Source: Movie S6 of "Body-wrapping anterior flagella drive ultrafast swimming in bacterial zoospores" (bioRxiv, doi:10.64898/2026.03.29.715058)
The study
The authors film swimming zoospores of the soil bacterium Actinoplanes missouriensis, roughly spherical cells about 1 µm across released from sporangia in water, to study how their flagella propel them.

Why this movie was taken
To view labelled flagellar filaments close to the glass while a zoospore swims near the coverslip. The strain lacks chemotaxis gene clusters 1 and 2 (Δche1–2) and carries a cysteine-substituted flagellin (fliC S260C), with its filaments labelled by DyLight 488 maleimide. Left: phase contrast (cell body). Centre: TIRF fluorescence (flagellar filaments), which excites dye only near the coverslip. Right: merge, with the phase-contrast channel apparently in red and inverted (judged from the frames; not stated). Images are viewed from the coverslip side without mirror inversion. The legend gives 0.625 ms per frame; the printed clock runs from 0.000 to 192.855 ms, about 0.645 ms per frame. Stated area 4.9 × 19.5 µm, which fits all three panels together (about 6.5 × 4.9 µm each). No scale bar is visible in the frames supplied.

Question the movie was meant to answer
How are the flagellar filaments arranged relative to the cell body and the swimming direction, and how do they move during swimming?

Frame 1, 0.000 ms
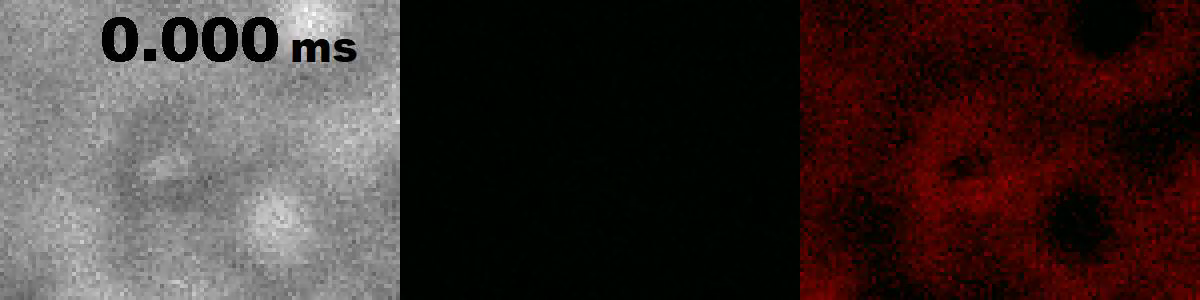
An Actinoplanes missouriensis zoospore is a roughly spherical, 1 µm motile cell that the sporangium releases into water. It swims by turning flagella: in bacteria generally, ion-driven motors in the envelope rotate stiff helical flagellin filaments through a flexible hook, and each rotating helix pushes on the water while the cell body counter-rotates to balance the torque. A sphere has no long axis to show where front and back lie, so the question is whether the filaments trail behind, lead, or wrap around the body. Here DyLight 488 on the substituted cysteine of FliC marks the filaments themselves, and TIRF lights only those within roughly 100–200 nm of the glass, so it should show the filament segments on the coverslip-facing side. Losing che1–2 probably alters control of motor switching, though what that does to these flagella cannot be assumed.

At the start, no labelled filament lies in the evanescent field, since the fluorescence panel is empty. Phase contrast shows no sharply focused swimmer either, only diffuse patches, including a rounded one about 1 µm wide that could be a defocused cell or simply background. The zoospore has therefore probably not yet reached this stretch of glass, and no swimming direction can be assigned.

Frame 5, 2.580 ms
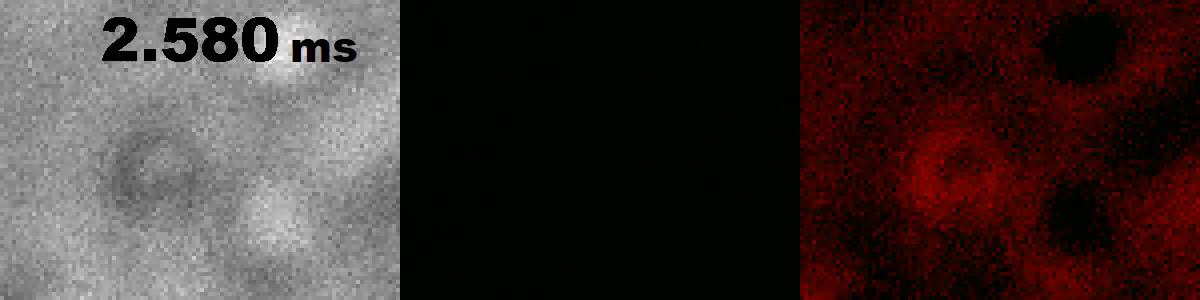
At least one zoospore is probably already swimming here, above the evanescent layer. One defocused, cell-sized body moves steadily about half a micrometre toward the other two, or roughly 200 µm/s. Diffusion would move a 1 µm sphere less than 0.1 µm in 2.6 ms, so flagellar thrust is the likely cause, although bulk flow is not excluded. Its rounded neighbour barely shifts, which argues against the whole fluid or stage moving together.

Another body's broad, irregular halo condenses into a compact ring about 1.4 µm across with little sideways travel, as expected if a cell is changing height relative to the focal plane. This contrast alone cannot establish whether it is descending toward the glass. No DyLight-labelled FliC filament appears, so any flagella remain beyond TIRF's reach and their arrangement is still unknown. My earlier suggestion that the zoospore had not reached this area now looks too narrow, because cells are probably already present out of focus.

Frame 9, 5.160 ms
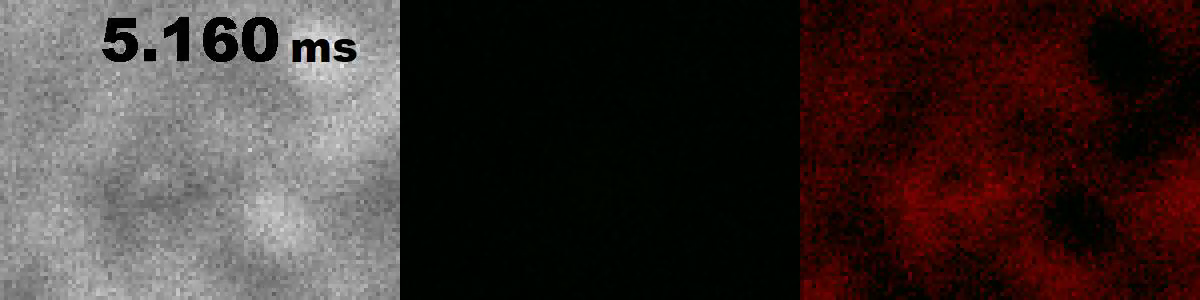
The upper zoospore is probably still swimming above the evanescent layer, but its course has turned sharply. Its defocused image travels roughly another 0.7 µm, averaging about 260 µm/s, with larger steps in the second half, and its overall heading has swung by about 120° from the previous interval, so it now crosses back toward the side it came from. A curve this tight fits a looping or helical path, as expected when an off-axis flagellar push makes a cell wobble, but changing defocus could also shift the apparent centre. The lower neighbour stays almost in place, so uniform flow remains a poor explanation.

The ring-shaped body does not keep the compact outline it had gained: it broadens and fades into a faint patch with little net sideways movement. The earlier condensation was therefore transient and should not be read as a steady approach; the body may be moving up and down or tilting, or overlapping out-of-focus images may be interfering.

The FliC fluorescence is at most a barely detectable haze near this body, with no resolvable filament, so flagellar arrangement remains unknown.

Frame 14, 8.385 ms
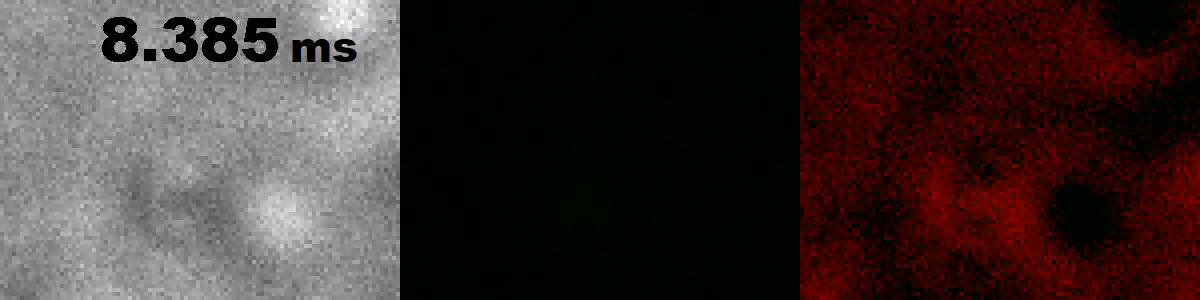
The upper zoospore keeps curving, so its flagella are probably driving it round a loop rather than along a straight course. Its defocused body travels roughly another 0.7 µm, averaging about 225 µm/s, but its heading turns again in the same rotational sense and now takes it back toward the field edge, where its image is increasingly cut off. Its position is only about 0.6 µm from where it began, although it has travelled more than 2 µm. This supports the wobbling, off-axis push suggested before, although defocus may enlarge the apparent loop. The lower neighbour stays in place while its image becomes slightly rounder and more distinct, as a small change in height could produce.

The faint body beside that neighbour remains irregular, but its dark contrast shifts a few tenths of a micrometre toward the neighbour. A weak FliC-label haze now lies over it, slightly clearer than before. This might mean that labelled flagella are nearing the evanescent field, but stray excitation of filaments farther from the glass could look the same. No single filament is resolved, so whether flagella trail, lead or wrap around the body remains open.

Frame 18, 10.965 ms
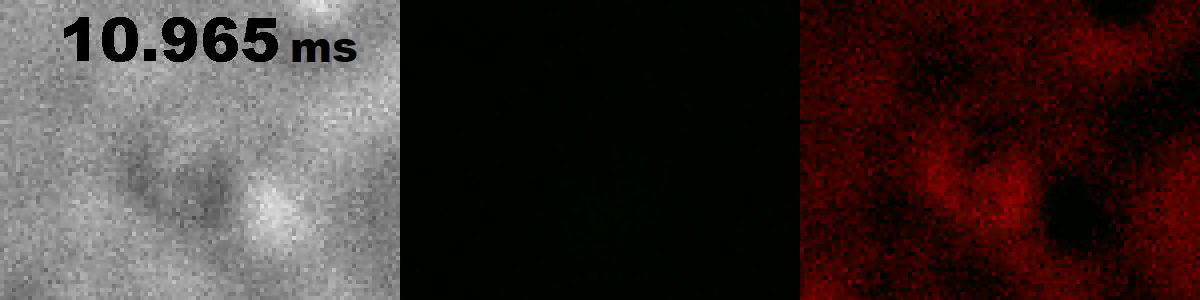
The faint body is probably a zoospore nearing the focal plane, which lies close to the glass. Its dark contrast gathers gradually into a rounder patch, roughly 1 µm across, beside its neighbour, while a fainter limb remains on the far side. In-focus cells normally look dark in phase contrast, so this fits an approach, although the earlier ring was transient and overlapping defocused images could still produce this pattern.

The FliC haze stays near this patch and seems to shift a few tenths of a micrometre toward the neighbour without clearly brightening. The labelled flagella may therefore belong to this cell, but there is no evidence that they have entered the evanescent field, and their arrangement remains unresolved.

The upper zoospore is not simply leaving: its clipped image slides back along the field edge toward where it started. In about 11 ms it has nearly closed one loop, about 1 µm wide, covering roughly 2.7 µm (about 250 µm/s along the path) for a net shift of only about 0.3 µm. Its flagella probably swing it around a helix seen nearly end-on. The lower neighbour shifts only about 0.1 µm, no more than Brownian motion or changing defocus could produce, so it shows no clear propulsion.

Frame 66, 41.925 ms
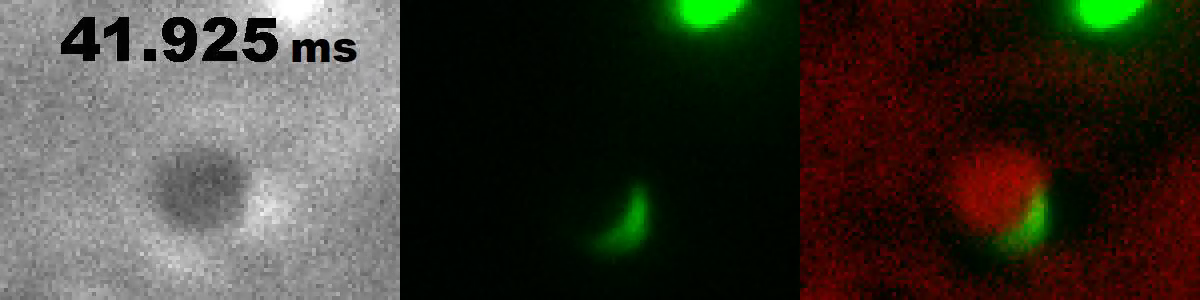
The zoospore has reached the glass and is turning flagella that lie close against its body. It is now a sharp, dark sphere about 1.5 µm across, and labelled FliC, climbing out of the haze from about 14 ms onward, forms a curved band up to about 1 µm long over its coverslip-facing side. This supports the earlier link between haze and this cell. During the latest ~11 ms, the band shrinks, crosses the body at changing angles, brightens, and returns to the cell's edge in much its starting arc. The body loops by roughly 0.4 µm every 10–11 ms, in step with the band and more than diffusion would give, probably wobbling under an off-axis flagellar push.

This recurrence, 90–100 per second, is probably the filament bundle turning around the body; how far the body turns too is unknown, and any faster spin may be under-sampled. Briefly doubled bands suggest several filaments or turns of one helix. TIRF hides segments farther from the glass, and with little net travel, leading or trailing cannot be assigned.

The upper defocused body runs another, similar loop of about 10 ms and then fades. A second cell comes into focus at the same edge, its labelled flagella brightening strongly as they probably enter the evanescent field; it may be the same cell descending.

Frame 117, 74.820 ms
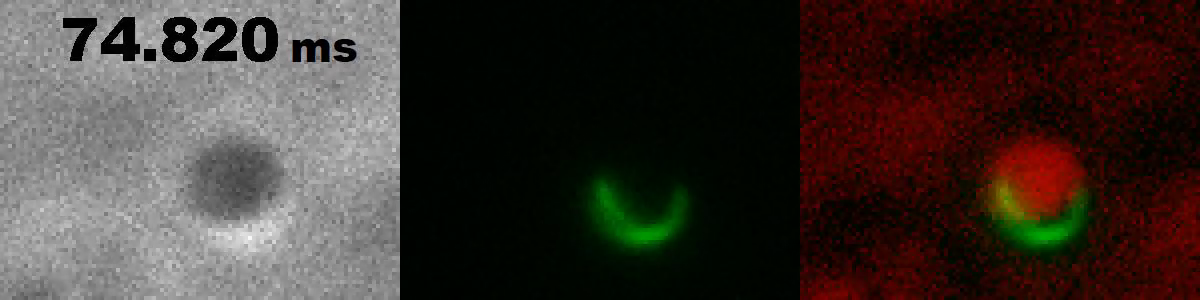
The zoospore keeps its flagella turning against its glass-facing side for about three more cycles, so the rhythm, now near 90 per second, looks sustained. Labelled FliC now forms an arc about 2 µm long around nearly half the body, longer than my earlier 1 µm estimate and stronger support for filaments curving around the cell. In the latest turn, the arc fades to a spot at the body's edge, then brightens and lengthens as it swings counterclockwise (seen from the coverslip) across the body's face, briefly doubling before reopening at the edge. The brightness peak mid-face is what TIRF would give if filaments were carried down to the glass and away again as the bundle turns.

Net drift is only about 0.6 µm in 33 ms (about 18 µm/s), probably because the thrust axis is tilted toward the glass or circling. The drift is enough to give the cell a front: the spot that persists when the rest goes dark sits at the leading edge, and about 70% of the visible FliC signal lies on the leading half. Filaments are therefore probably gathered toward the front, although a front pole tipped toward the glass would exaggerate this in TIRF. The second cell's flagella are no longer visible.

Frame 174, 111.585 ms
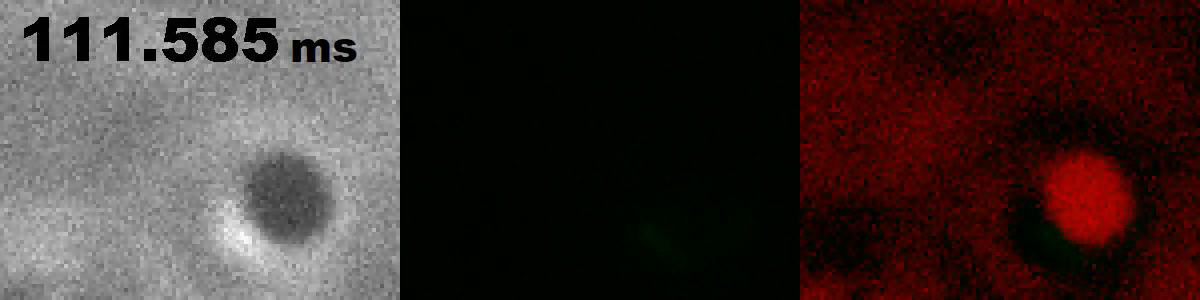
The zoospore's filaments now appear to circle the body completely. In the latest ~11 ms cycle, labelled FliC is almost absent for about 3 ms, then rises at the leading edge as an outward-bowed arc about 1.3 µm long. It straightens and brightens across the coverslip-facing side, bows the other way at the opposite, more rearward edge and vanishes, with no sweep back. This is how a curved bundle hugging a sphere would look as it passed through the evanescent field, so the dark phase probably marks its trip over the far side.

The near-90-per-second rhythm is unchanged, and net drift is about 0.9 µm in 37 ms (about 25 µm/s). Measured against the course averaged over whole cycles, the band lies oblique, at about 30–45°, and slants as a right-handed thread would when seen from the coverslip. A right-handed bundle whose near side moves rearward would screw the cell forward, so the sweep itself could supply thrust, with the body turning the other way to balance torque. The handedness assumes that the turning axis lies near the course. In Pseudomonas putida, a bundle wrapped around the body also circles it and drives it forward, but as a left-handed helix [PMC5711944].

The body also shifts opposite to the sweep, although dye leakage into phase contrast may exaggerate this.

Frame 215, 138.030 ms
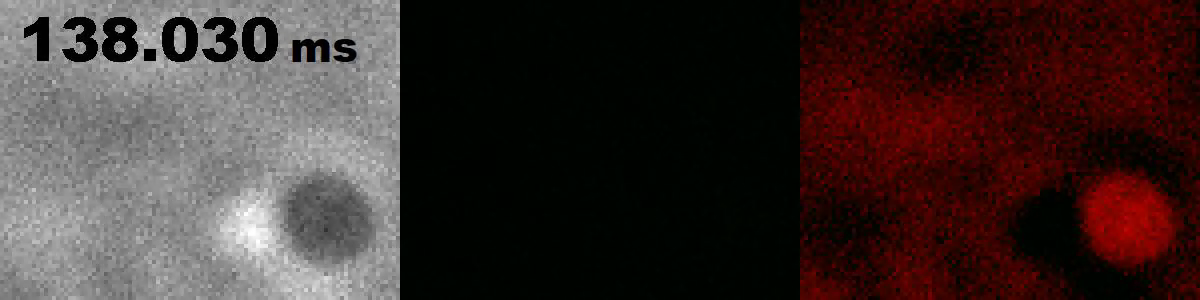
The zoospore keeps swimming along the glass with its filaments circling its body. It advances about 0.6–0.7 µm in 26 ms (roughly 25 µm/s, similar to before), and the latest cycle again takes about 11 ms.

Labelled FliC crosses the coverslip-facing side in about 6 ms, then stays dark for about 4 ms, probably while passing over the far side. It again enters on the leading side and is weighted toward the leading half. At mid-face the band fans into at least two strands that converge toward its forward end, suggesting several filaments, or turns of one helix, gathered loosely at the front. It now exits by shrinking to a spot at the body's edge, so the bundle's tilt has probably changed. The band lies about 50–60° from the cycle-averaged course, steeper than before but slanted the same way, which fits filaments wrapped obliquely around the body rather than trailing behind it.

The body shifts away from the sweeping bundle, then returns about 0.4 µm with the fluorescence almost or wholly gone. Dye leakage therefore cannot explain all the wobble, and this back-and-forth favours an off-axis flagellar push over simple rolling.

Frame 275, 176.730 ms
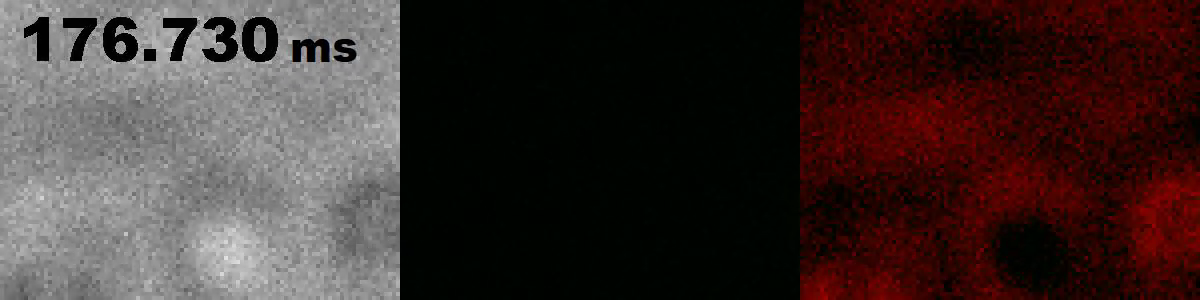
The zoospore keeps swimming along the glass with its filaments circling it, and is now leaving the field. Compared at the same dark phase of the cycle, its body advances about 1 µm in 33 ms (roughly 30 µm/s), close to the earlier pace. A bright, defocused body, probably another cell, is left behind rather than carried along, which favours propulsion over bulk flow.

Labelled FliC still appears as a band about 1 µm long that enters from the leading side, crosses the coverslip-facing side and shrinks to a spot, so the sweep direction and manner of exit persist. Its entry now lies beyond the field, so its later absence neither measures the dark phase nor shows that rotation stopped.

The body also pales around the band's crossing, darkens while the band is gone, then pales again about 11 ms later. It probably bobs or tilts once per turn, consistent with an off-axis push, although light from filaments just outside the field could contribute.

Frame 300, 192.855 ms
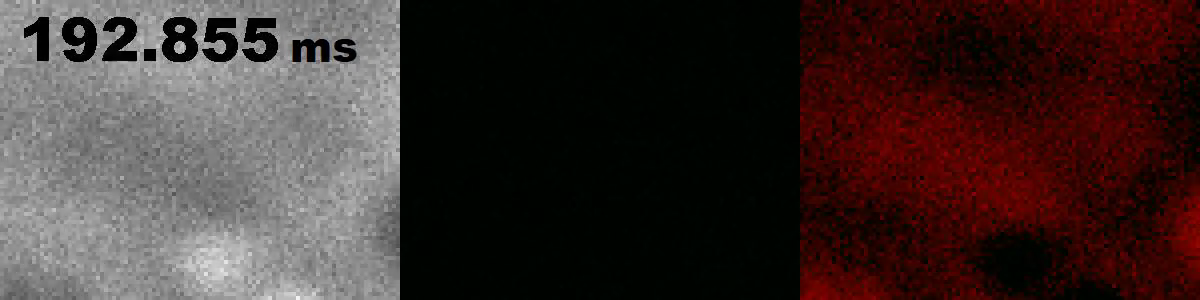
The zoospore keeps wobbling as it swims out of the field, so its flagella are probably still turning although no FliC label appears. Its trailing edge moves outward, slips back roughly 0.3 µm by about 187–189 ms, then surges outward about 0.6–0.7 µm by the end. The backward extremes fall about 11 ms apart, matching the earlier filament rhythm. Dye leakage is an unlikely cause with the fluorescence panel dark, so an off-axis flagellar push remains the better explanation, although tilting or defocus could shift this clipped edge too. Too little of the cell remains for a reliable speed. The defocused neighbour stays nearly in place, and another bright body, probably a cell out of focus, appears at the lower edge.

Overall, the movie supports filaments wrapped obliquely against the cell body, weighted toward its leading half, and circling it about 90 times per second during swimming. It does not settle how much the body turns in return, whether each helix also spins faster, or where filaments lie beyond TIRF's reach.

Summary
The zoospore swims with FliC flagella wrapped obliquely against its body, mostly on its leading half, and the bundle circles the body. At 0–11 ms there are only out-of-focus bodies and faint FliC haze. The upper body, probably a swimming zoospore, runs about 2.7 µm around a nearly closed loop in 11 ms: about 250 µm/s along its path, but only about 0.3 µm net.

By 41.925 ms one zoospore is sharp near the glass, with a labelled arc along its edge. It advances about 2.7 µm from about 38 to 154 ms (about 23 µm/s, averaged over whole cycles) while wobbling about 0.4 µm each turn, and has almost left the field by 192.855 ms. FliC repeatedly crosses its coverslip-facing side, then dims or disappears, probably while passing over the far side. Followed on the cell itself, these passes average about 11.4 ms apart and the body's wobble 11.2 ms, or about 88 turns per second. A fixed-line kymograph spaces them slightly wider because the cell drifts along it. The circling is probably the bundle turning around the body, with some counter-rotation of the body to balance torque.

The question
Largely answered for the coverslip-facing side. The filaments form a curved band or loose bundle against the body, about 30–60° from the cycle-averaged course. About 60–70% of the visible FliC signal lies on the leading half in the well-framed cycles, and at 65–67 ms the last visible spot sits at the leading edge. TIRF would exaggerate this if the front tips toward the glass, but in a companion movie of freely swimming cells FliC also lies ahead of the body on average, in both the parent background and Δche1–2. The arrangement is therefore anterior and body-wrapping, not a trailing bundle.

Seen from the coverslip, the strands slant like a right-handed thread and sweep from the leading edge rearward. A right-handed bundle turning that way would screw the cell forward. Pseudomonas putida also swims with a circling, wrapped bundle, but a left-handed one [PMC5711944]. Handedness here assumes that the turning axis lies near the course. Where filaments attach, whether each helix spins faster and how much the body rotates remain unresolved.

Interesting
The body wobbles once per filament cycle, moving opposite to the bundle, even when FliC fluorescence is dark. This could mean that flagella push off-axis, so the swimming path is helical; the looping upper body fits this. I am fairly confident; defocus contributes. Three-dimensional tracking away from glass, with a spot marking the cell surface, would separate wobble from body rotation.

The band sometimes splits into strands that converge toward its forward end. Several flagella may gather near a front pole, or one helix may show several turns. I am unsure. Electron microscopy could count filaments and locate their bases; sparse labelling with faster imaging could follow one.

The sweep keeps one direction over about 13 cycles from about 29 to 166 ms, with no visible reversal. Motors may turn steadily one way in Δche1–2, but this is one cell over less than 150 ms, so confidence is low. Comparing longer tracks of wild type, Δche1–2 and the complemented strain, all with labelled FliC, would test whether these genes control switching.

